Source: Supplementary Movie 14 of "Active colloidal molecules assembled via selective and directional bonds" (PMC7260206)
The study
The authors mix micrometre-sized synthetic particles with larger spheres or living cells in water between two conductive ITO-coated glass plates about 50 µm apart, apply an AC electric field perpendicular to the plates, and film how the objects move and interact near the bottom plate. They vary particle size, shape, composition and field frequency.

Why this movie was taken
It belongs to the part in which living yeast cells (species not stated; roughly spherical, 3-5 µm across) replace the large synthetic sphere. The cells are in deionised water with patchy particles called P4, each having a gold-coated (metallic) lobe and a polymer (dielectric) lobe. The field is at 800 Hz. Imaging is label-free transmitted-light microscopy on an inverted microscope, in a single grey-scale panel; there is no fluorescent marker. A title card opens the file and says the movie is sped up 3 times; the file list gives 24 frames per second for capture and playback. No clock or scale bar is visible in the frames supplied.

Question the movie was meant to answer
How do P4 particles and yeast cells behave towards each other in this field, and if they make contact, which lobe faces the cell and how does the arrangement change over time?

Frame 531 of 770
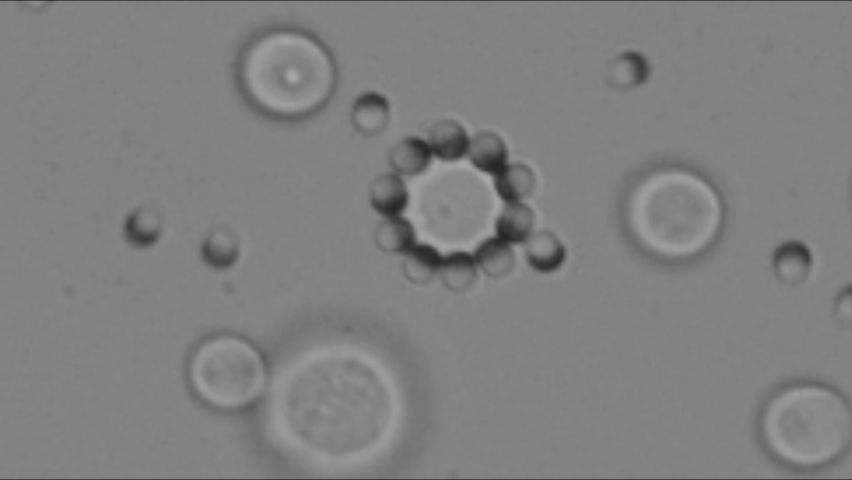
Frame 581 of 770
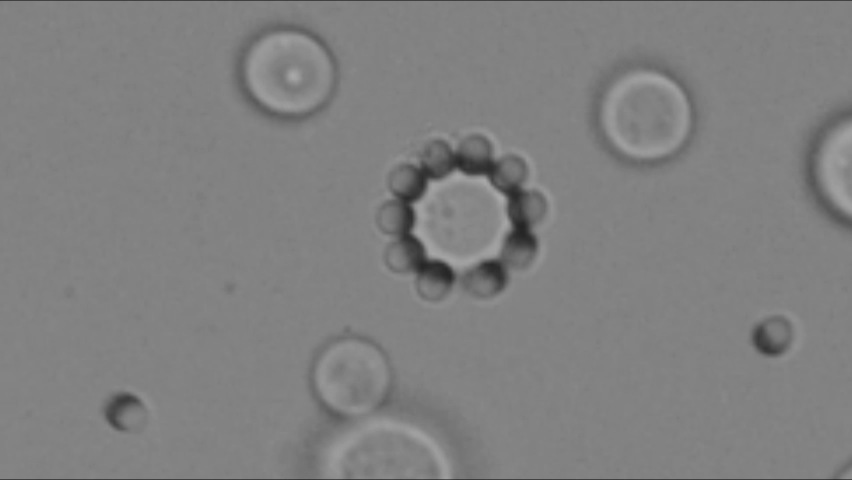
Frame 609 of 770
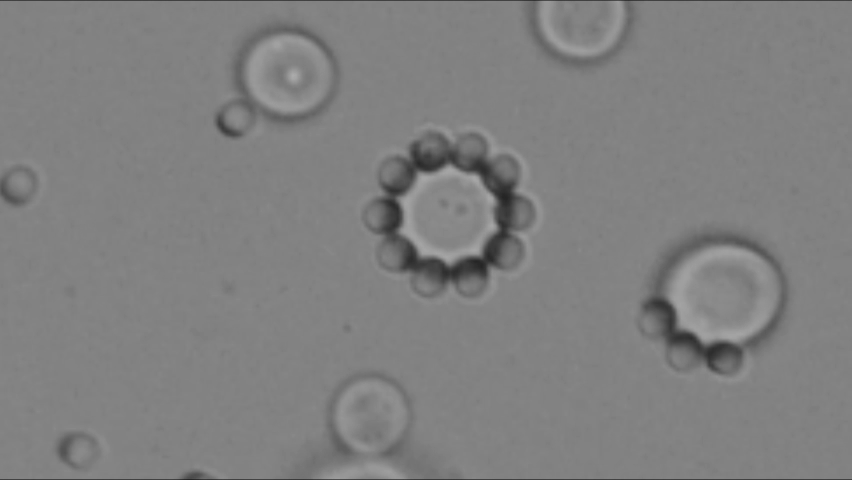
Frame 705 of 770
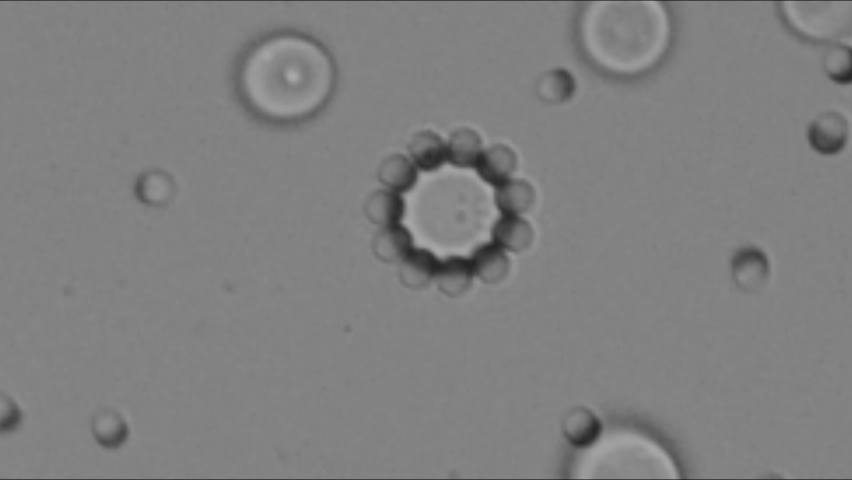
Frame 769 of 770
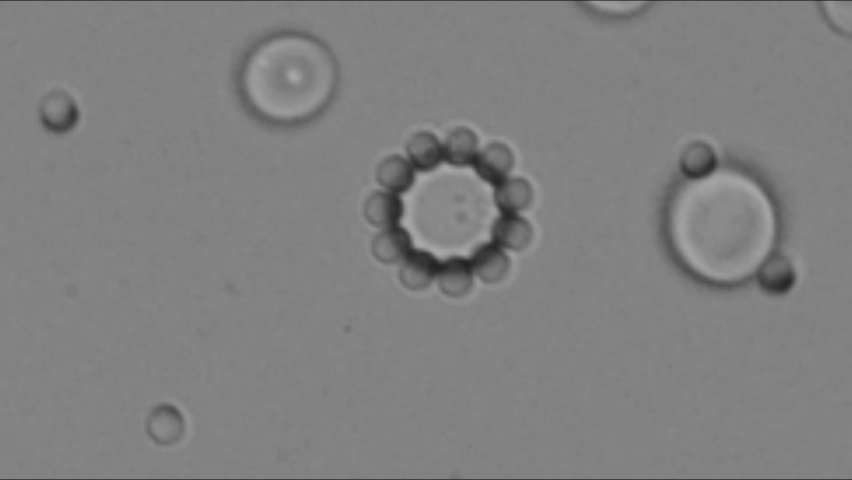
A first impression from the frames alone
One extra P4 takes the ring from sliding to turning as one body to arrest, with a delay before it stops. Frames: at 609-615 ten P4 still open small gaps. By 637 eleven sit at the wall and their darker lobes form an almost continuous inner belt. Shuffling stops at once, but ring and internal spots still turn about 50 degrees together, and from about 690 to 769 the pattern and spots are static. Inference: filling the wall removes sliding immediately, while the sideways lobe tilts that produce torque relax more slowly or cancel. The cell wall would then act as a circular track whose motion switches off at a critical occupancy. The delay between locking and arrest is not explained by the background.

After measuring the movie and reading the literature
Closing particle ring locks a spinning yeast cell
In one filmed case, an eleventh particle filling the last gap around a yeast cell locked the sliding ring almost at once, yet ring and cell turned about 50 degrees more in uneven steps before stopping.

Here particles with a gold and a polymer lobe (P4) gather round one yeast cell, gold inward. The first reader proposed that an eleventh particle stops sliding at once, but that turning stops later because lobe tilts relax slowly. This is one closure of one cell. No second closure at 800 Hz was available and no particle was removed, so cause stays untested.

The observation holds. Ten P4 sit on the wall until 619 and eleven from 621. The ring pattern then becomes rigid. Ring and internal spots each turn 51 degrees by 691 and then stay within about ten degrees. The lock is slightly loose: the ring leads the cell by about 9 degrees in the first 20 frames.

Two measurements alter the meaning. First, the cell already spun before the lock, at 2.3-3.9 degrees per frame in 581-619, though ten-particle rings also had slow spells. In that phase mean lobe tilt goes with spin (r = 0.49), but at near-zero tilt the cell still turned at 1.35 degrees per frame, so tilt is only part of the drive. Second, mean absolute tilt falls from 22 to 9 degrees between 619 and 621, and the signed mean is near zero within a few frames. The later turn is stepwise, with a plateau between jumps of 8.7 and 7.1 degrees, and is not slower when lobes are straighter. Absolute tilt does settle a little more, from 9.5 to 6.2 degrees, which leaves some room for the first reader's account. Passing P4 accompany the jumps, yet later passes do nothing. Creep, collisions and pinning are inferences.

Movie 15 (1500 Hz) gives one more closure. There a ring of 11, then 12 by eye, falls from about 2.5 to about 0.5 degrees per frame near 2277 and reverses sense. It keeps creeping and travelling, so the arrest did not recur (0 of 1), and its lobes stay visibly tilted, which counts against straightening as the general cause. Another ringed cell there keeps spinning. A filled ring is therefore not a universal off switch.

The paper already says that particles slide until the cell is saturated and are then static, shows this in Fig. 6e, and shows in Fig. S16 that carousels occur only at higher frequency. It does not mention the residual turn. PMC10807723 and PMC10883369 treat related but different clusters. What is left is a measured detail of a reported result, seen once.

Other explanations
1. First reader: lobe tilts relax slowly and torque dies with them. For: the small late fall in absolute tilt. Against: signed tilt is -0.95, +0.64 and +0.32 deg in the three turning blocks and +0.66 deg at rest; late turning (667-691, 0.99 deg/frame) happens with absolute tilt already 6.2 deg, against 6.5 at rest; step correlation with signed tilt is 0.07, with absolute tilt 0.07. Tilts below about 0.5 deg, or out of plane, are not excluded. About 20%.
2. Kicks from passing P4. For: a P4 touches at 637-641 and leaves in the turning sense as the 8.7 deg jump occurs; P4 pass at 665-669 near the 7.1 deg jump. Against: passes at 713-719, 725-727 and 737-745 give no step. A contributor at most, about 30%.
3. Pinning to the glass makes the arrest. For: centre step rms 0.85 px in 729-769 against 1.3-1.5 px just after lock. Against: most of the fall (from about 5 px) comes at the lock, it was still 1.26 px in 687-729 after rotation had stopped, and drift correction was noisy. About 25%.
4. Thermal turning: a rough inferred estimate of 10 deg makes 50 deg unlikely, but scale and time are uncalibrated. About 5%.
5. Splice, refocus or tracking artefact: no discontinuity, and ring and interior were registered separately, with a shared centre. Under 5%.
Items 1-4 can act together.

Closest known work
PMC7260206 (source, opened): nearest. Same movie; sliding then static at saturation, alignment-dependent rotation at 1500 Hz. Left over: the measured 10-to-11 lock, the pre-closure cell spin, and the stepwise 50 deg, in one cell.
PMC10807723 (opened, passages): snowman-shaped chemically driven colloids on a passive sphere, up to full occupancy; orbiting leaves the sphere's orientation nearly unchanged, unlike here; no locking delay in the passages read.
PMC10883369 (opened, passages): arrested motility of ICEP Janus discs through pairing; neither touching nor a ring.
PMC11775524, PMC11440515, PMC5711812: not opened, abstracts seen in searches only; related assemblies and rotators.

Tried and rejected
Automatic P4 detection in Movie 15 failed in both clips (marks on dark gaps or empty space). Its counts, gaps and tilts are not used; only pattern rotation and counts by eye are (second clip 11 then 12; carousel about 10-11).
A tilt test of the Movie 15 closure was therefore tried and could not be made; by eye lobes remain tilted after it.
Ring rotation before frame 620 is aliased by the 36 deg spacing, so only the interior was used there; it is unreliable around 281-371 and 521-565, and steps with correlation below 0.5 were dropped in the tilt test.
The tilt correlation comes from one cell and neighbouring frames are not independent; the shift test only partly answers this.
A search for fully quiet ten-particle spells (16 frames, under 8 deg net, good correlation) found none, although 479-495 is a near-lock that dissolved.
Real time is not calibrated; if 24 fps and 3x hold, the residual turn lasts about 9 s.

